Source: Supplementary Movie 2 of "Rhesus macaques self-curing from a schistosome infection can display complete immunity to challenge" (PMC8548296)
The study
The authors infected rhesus macaques with the blood fluke S. mansoni, exposed them again to the parasite at week 42, and followed them to week 62. Among many measurements, they tested what blood plasma collected at different times does to young larvae (schistosomula) in culture.

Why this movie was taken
It is one of three movies recording larval motility; the others show larvae with plasma from week 16 and control larvae without plasma. Here, schistosomula made by mechanically transforming cercariae were kept 3 days in medium, then cultured a further 48 h with plasma (33% v/v in the described assay) collected at week 62, 20 weeks after the second exposure. Single panel, transmitted light, no fluorescent marker or stain described for this recording; Olympus CKX41 inverted microscope. The elongated bodies are the schistosomula. The printed scale bar reads 200 pixel; its physical length, the frame interval and the duration are not stated.

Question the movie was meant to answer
How do the larvae move, and how much, after culture with this plasma?

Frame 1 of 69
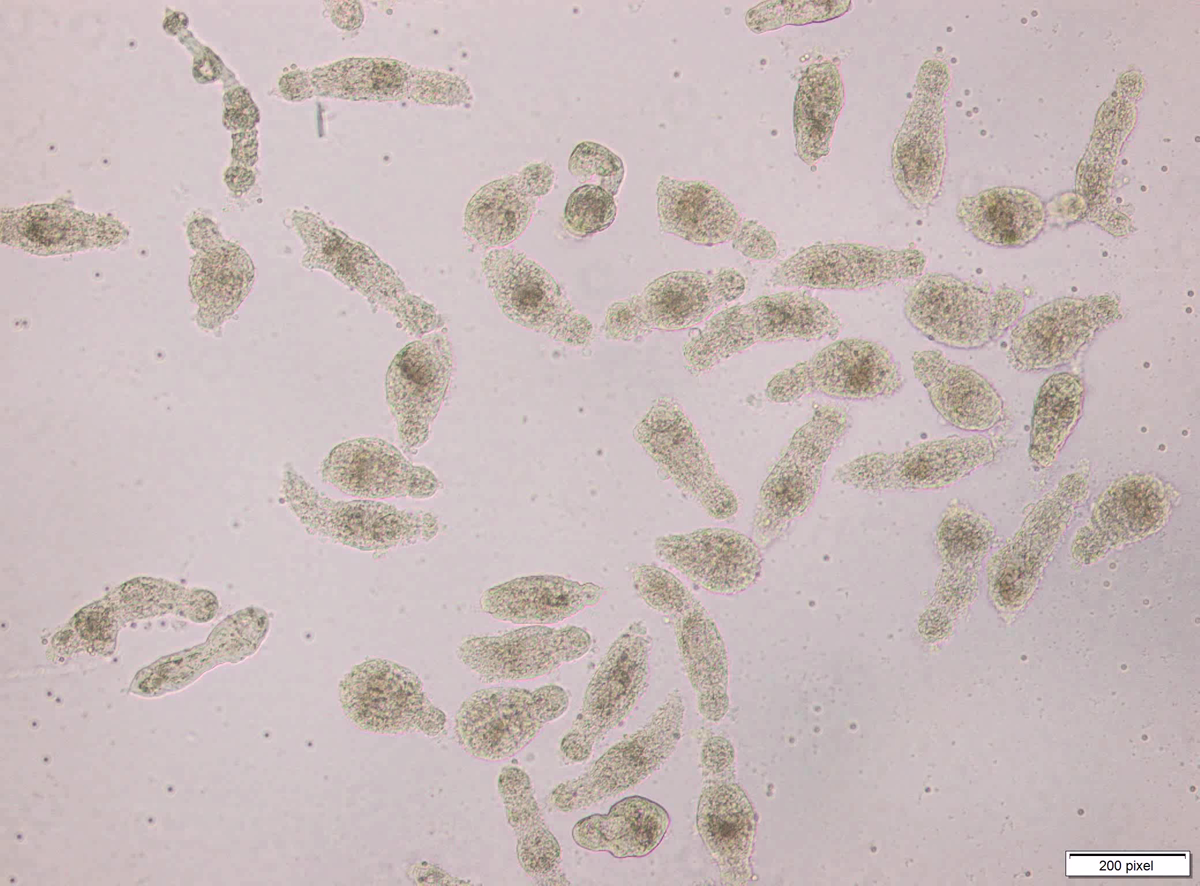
These are schistosomula, the young larvae of the blood fluke. Each is wrapped in a tegument, a continuous syncytial skin that absorbs nutrients and faces host immunity. Beneath it, circular and longitudinal muscle layers under nervous control alternately squeeze the body long and thin or pull it short and broad, the movement a larva normally uses to work through tissue and vessels. The experiment probes whether plasma from macaques exposed twice to the parasite impairs this machinery over 48 h. Plasma could act through antibodies binding the tegument or swallowed into the developing gut, or through other components. Complement alone is a weaker candidate, because schistosomula become largely resistant to complement in normal human serum within two hours of transformation (PMC11588701). This recording cannot separate these causes.

Most of the roughly 45 larvae already look damaged: their interiors are coarsely granular and opaque, their margins rough and fuzzy, and many have a swollen trunk with a narrow, knob-like end. One is pinched into a chain of beads. This suggests a failing tegument and disorganised tissue, though adhering plasma material could also roughen the outline. One larva beside a granular neighbour differs most, with a smooth, sharp edge, a translucent body and a waist between two broader regions, which fits intact tegument and probably working muscle. A few others also keep a sharp edge, including one folded on itself and one that is short and pear-shaped. A still frame cannot show which larvae move; that is what the following frames must test.

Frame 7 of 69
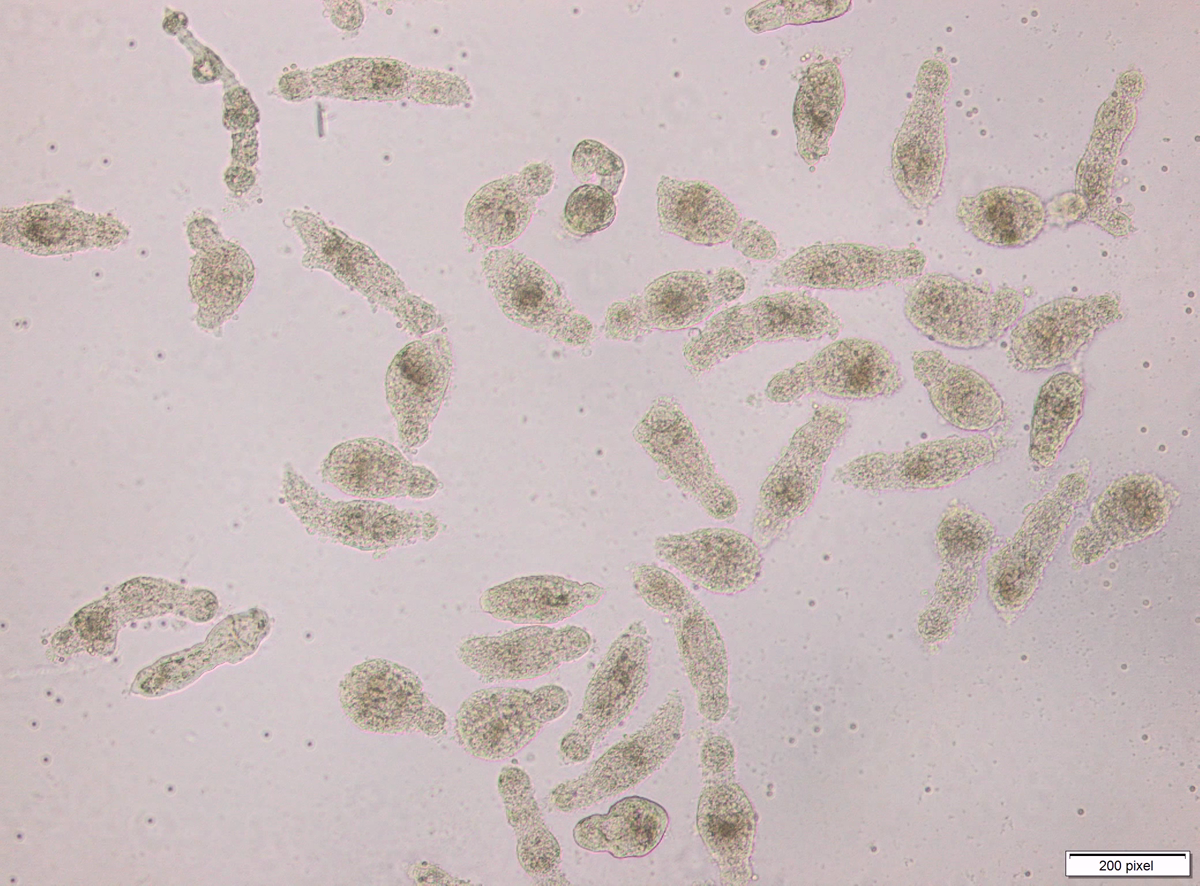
The smooth-edged, translucent larva is alive: its muscle reshapes one end while the rest of its body barely moves. That end was broad and rounded; now its tip is narrower and blunter, and a faint crease across the swollen region behind it has sharpened. Local contraction of the body-wall muscle probably squeezed the tip and pushed soft tissue or fluid along inside. This is likely the anterior end, where the oral sucker and head musculature make probing movements, although no sucker can be identified here. The waist and opposite end hold almost the same place, so the larva is flexing without crawling.

At least two other larvae also stir, far more weakly. The free limb of the folded larva lifts slightly away from its rounded half, and a stout, darker larva shifts its dark inner mass and narrow end. Both changes are only a few per cent of the body, but the rough-edged larvae show nothing like them, so muscle in these two probably still works. The granular neighbour and most others show no change of shape. Their stillness fits lost muscle function or death, but with the frame interval unknown, a slow or intermittent mover could still be missed.

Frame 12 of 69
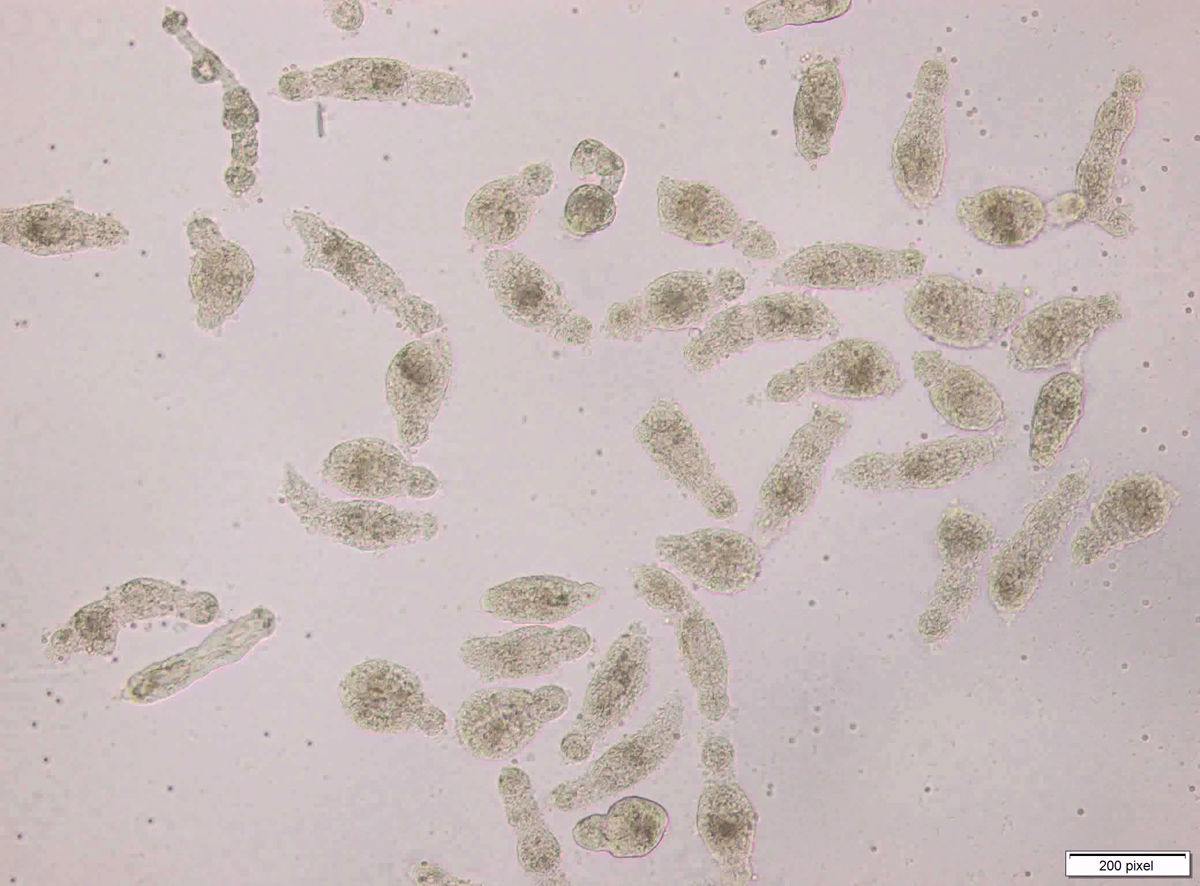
The translucent larva has passed from a local squeeze to a lengthening of the whole body, by roughly a tenth. Its tip first pinches off as a distinct knob and pushes out a little; then the crease and waist disappear and the swelling flattens, leaving a nearly straight tube that keeps the small knob at the presumed anterior end. Circular muscle probably tightened around the swollen region while the waist relaxed, pushing fluid and soft tissue backward. The opposite end supports this: it holds its width while reaching farther out, whereas the knob hardly advances once it has formed. The larva is therefore redistributing its volume rather than travelling, perhaps because it lacks a grip on the dish. This peristalsis-like change means that muscle along much of the body still works together, so the activity is no longer confined to one end.

The granular neighbour shifts very slightly as a whole when the mover lengthens beside it, without changing shape, so it is probably nudged or carried by stirred fluid. Most other larvae hold their shapes, which fits paralysis or death, although the recording is still short.

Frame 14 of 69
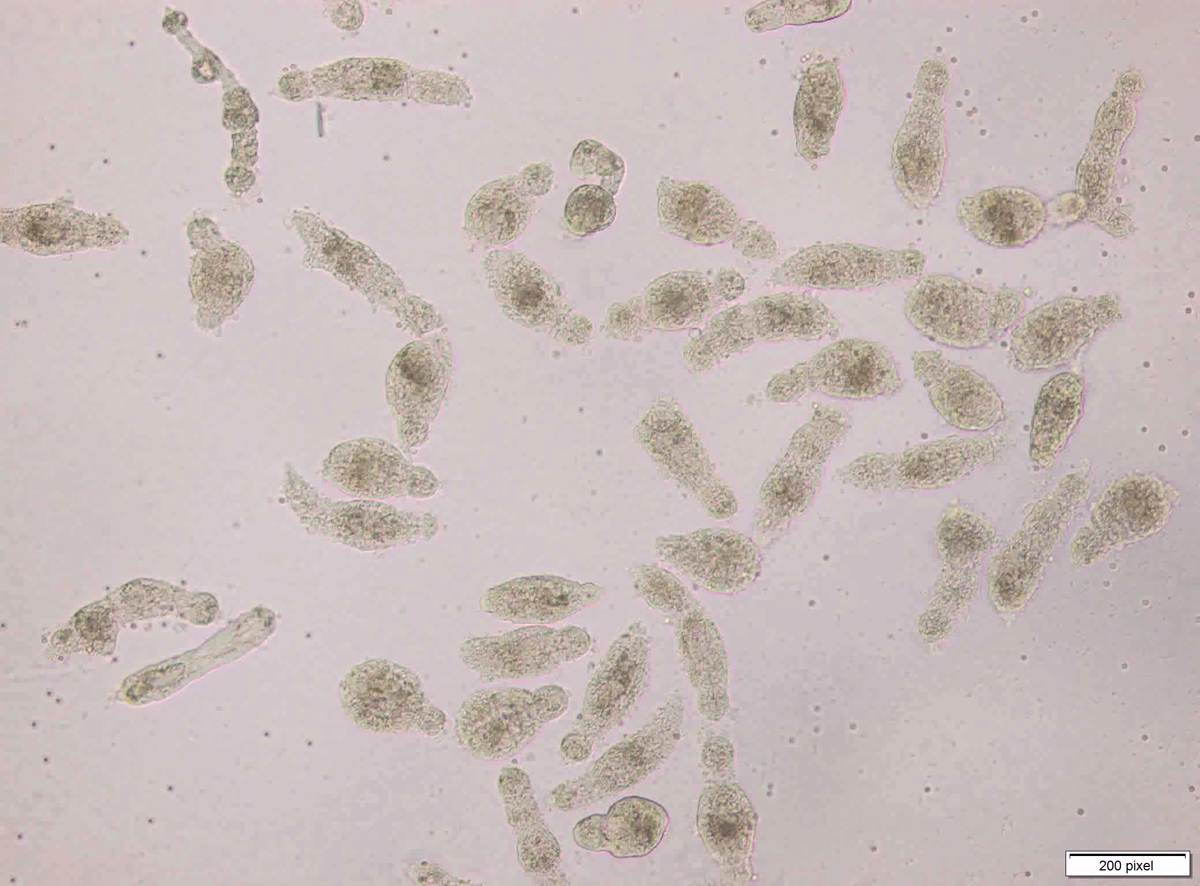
The translucent larva is still lengthening, and its muscle is now narrowing the middle of the body. The end opposite the presumed head pushes slightly farther out while the head end stays almost in place, so the body stretches without crawling. A shallow waist has returned at mid-body, and the head-end knob now blends into a smoother, slightly fuller region. Circular muscle is probably tightening at the waist while the wall on either side gives way, displacing fluid and soft tissue toward both ends. A pale, elongated area near the extending end has become more distinct, perhaps internal tissue or fluid shifted by this squeeze, though a gut cannot be identified. Which end is the head also remains a guess.

The change is small but continues in the same direction, which fits a sustained, coordinated contraction rather than a twitch. The other larvae show no shape change, including the granular neighbour only a short distance away.

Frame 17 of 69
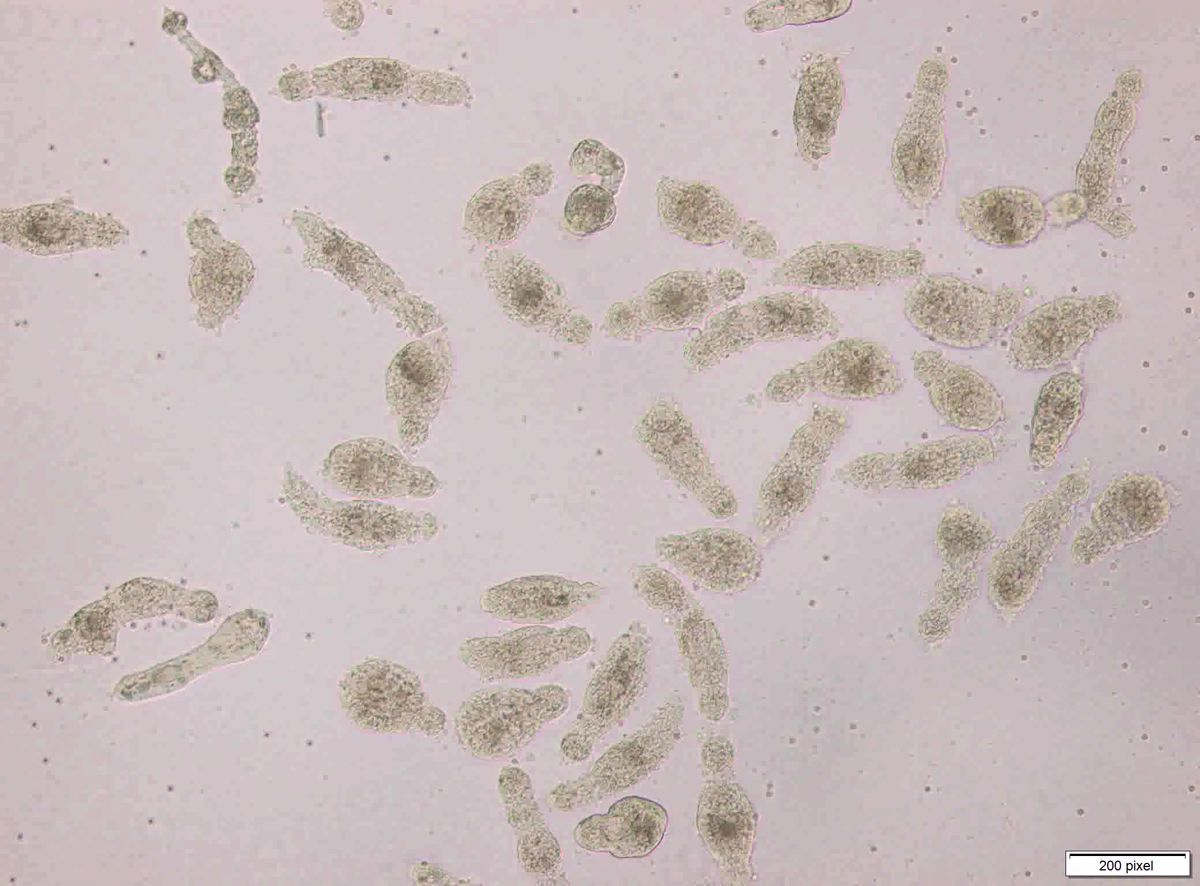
The translucent larva has reversed its squeeze: its presumed head end is filling again while the opposite end tapers. Over three frames, the head end progressively swells from a slim, blunt tip into a rounded bulb and draws back slightly, as the far end narrows and reaches a little farther out. Circular muscle is probably tightening around the far half and driving fluid and soft tissue through the waist. Relaxing circular muscle, perhaps with shortening longitudinal muscle, would let the head end widen. The pale area in the far half has become shorter and rounder, which fits internal tissue being compressed there.

The body's overall length hardly changes, so lengthening has largely given way to a shift of volume between its ends. The head end's return toward its earlier broad shape suggests alternating contraction and relaxation, and argues against the single sustained contraction I favoured last time. The larva still gains little ground. The granular neighbour and the other larvae show no clear shape change.

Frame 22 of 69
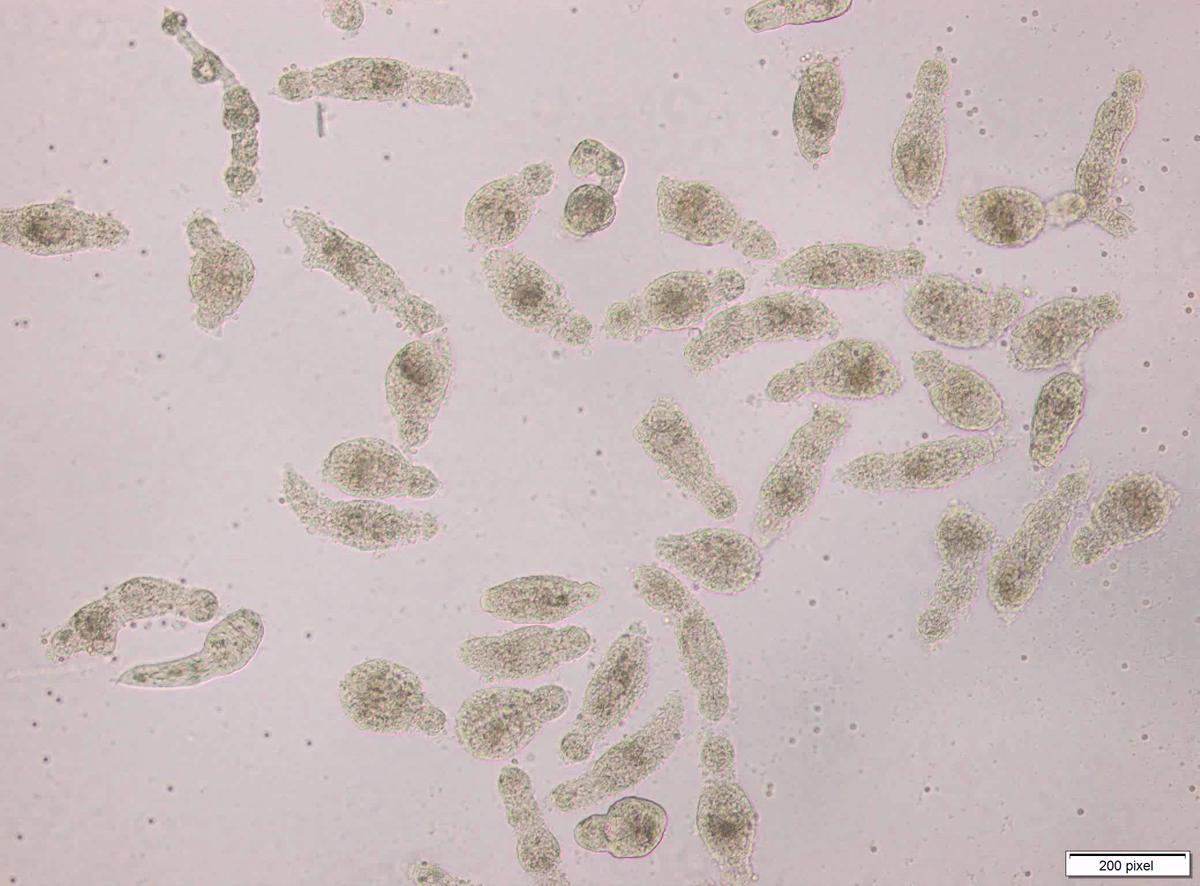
The translucent larva is now bending as well as squeezing, which means it can drive the muscle on its two flanks separately. It curves progressively toward its granular neighbour as the far half swings round, and the body shortens by roughly a tenth. The swinging tip stays blunt at first and only becomes a sharp point at the end of the swing. Longitudinal muscle is probably shortening more along the inner flank, while circular muscle grips the tapering half and pushes fluid and soft tissue into the opposite end. That end swells into a broad club, and the fine creases now crossing it suggest that longitudinal muscle is shortening there and wrinkling the tegument.

The pointed tip could equally be a probing front, so my head assignment is weaker than earlier notes implied. A faint strand fixed to this tip has been there since the first frame and swings with it, so the larva did not release it in this movement. It could be adhering material or, as a guess, a remnant where the cercarial tail broke off, which would make this the rear. The larva pivots within nearly the same space, without clear crawling. Most other larvae remain still, including the rough-edged ones, so a flow that moves everything cannot explain the bend.

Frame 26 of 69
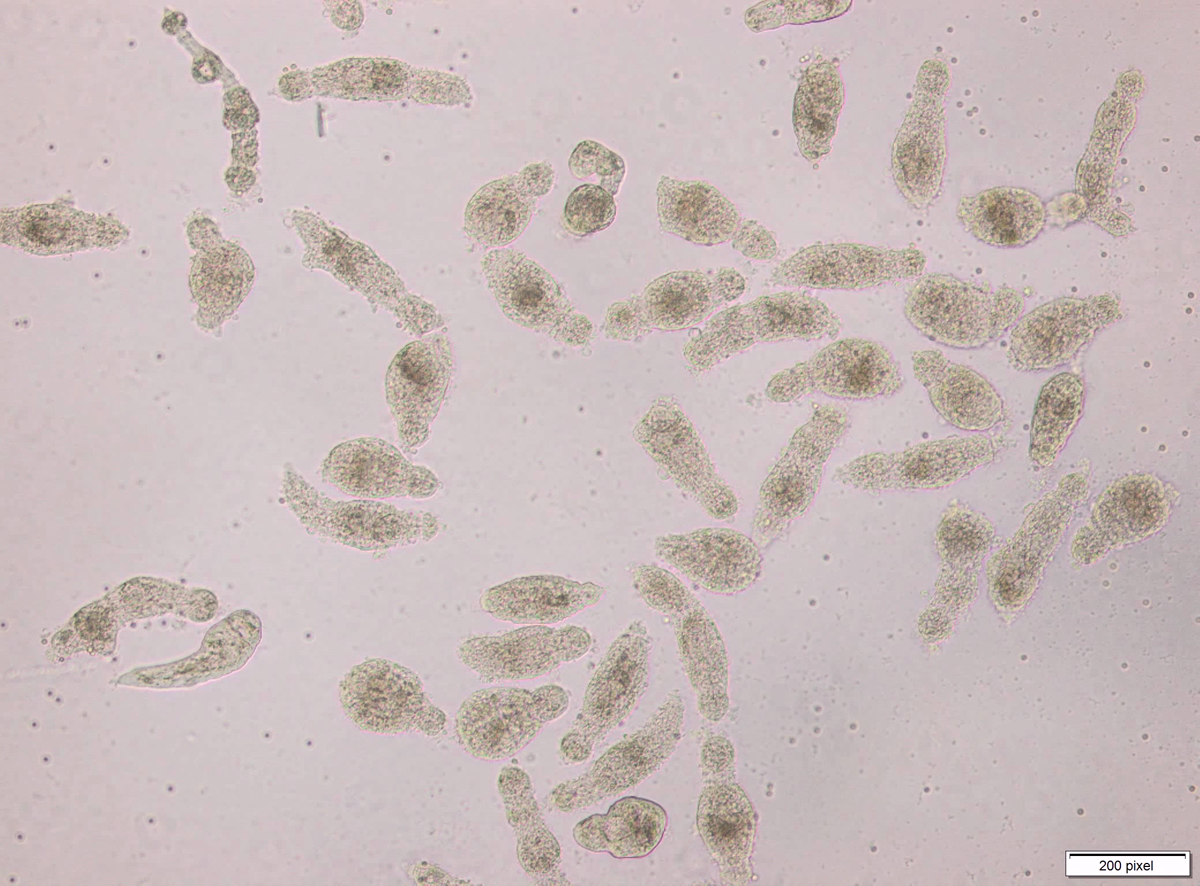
The translucent larva is reversing its squeeze again, letting fluid and soft tissue flow back from the club-shaped end into the tapered half. The tapered half thickens gradually, most clearly next to the club, so the waist becomes a smooth slope, while the club slims a little. The fine creases give way to fewer, stronger folds that set off a small cap at the club's tip. Circular muscle is probably beginning to tighten there as it relaxes in the tapered half. A similar crease behind this tip came before the earlier lengthening, so the larva may be starting another round of the same wave, which would fit rhythmic nervous control.

The bend persists and the pointed tip stays in place, so the flank muscles seem to hold their posture while volume shifts inside. The pale area has lost its outline as the tapered half fills, which fits tissue displaced by pressure rather than a fixed organ. The folded larva's free limb shifts barely at all, and the rough-edged larvae remain motionless.

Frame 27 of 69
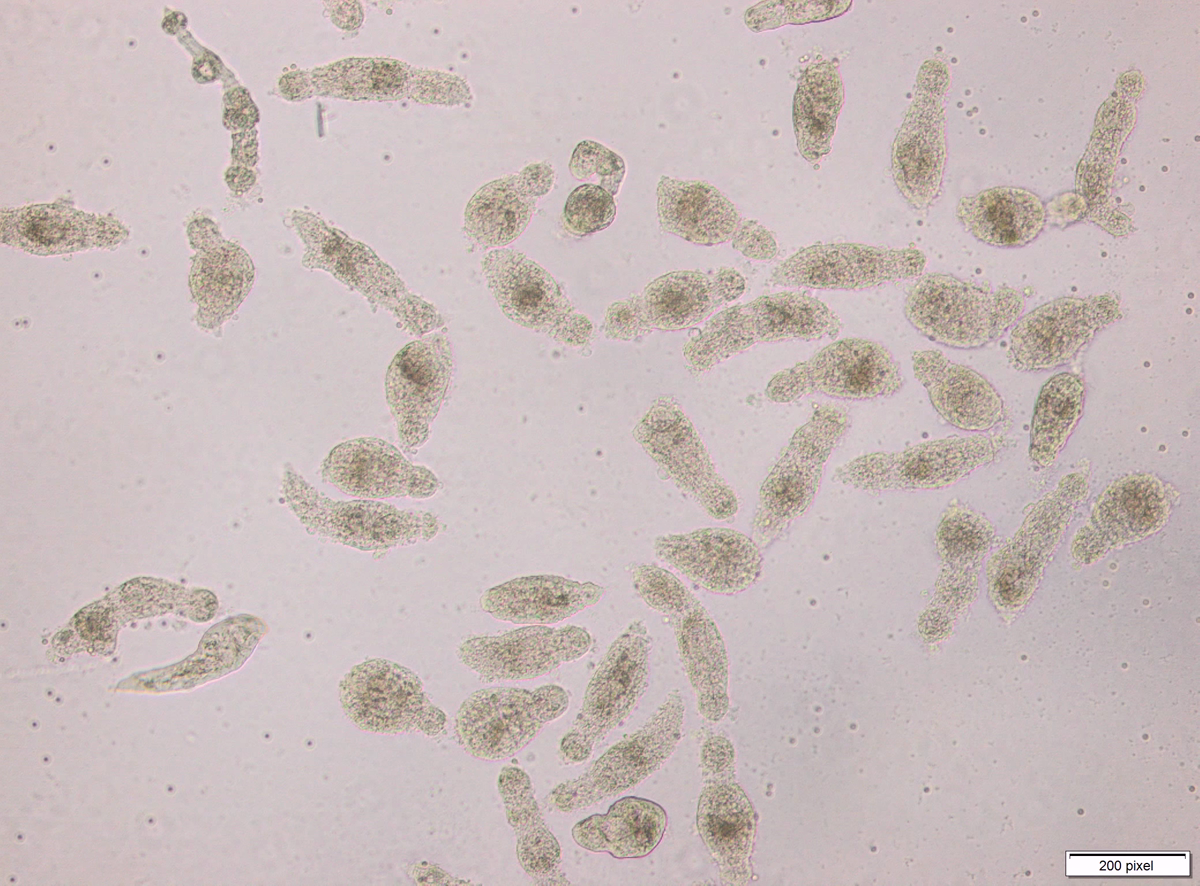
The translucent larva has carried through the squeeze that was starting at its club-shaped end, and the whole body begins to straighten and lengthen. The rounded cap narrows into a cone pushed outward, faster than the gradual refilling before it, though not as abruptly as it looks, because this step probably spans about two ordinary frame intervals. The folds that set off the cap give way to looser, swirled internal contours. Circular muscle has probably closed around the cap while longitudinal muscle there let go, so internal pressure drives the tip forward. The opposite tip stays nearly in place as the half behind it swings a little away from the granular neighbour, so the curve begins to flatten, which fits release of the shortened inner flank.

This supports the idea of a repeating cycle, since a crease behind this tip has again come before lengthening. Both ends can now form a point, so a pointed shape cannot identify the head. The fringes at both tips may mean they moved during exposure or left the focal plane. The rough-edged larvae remain still.

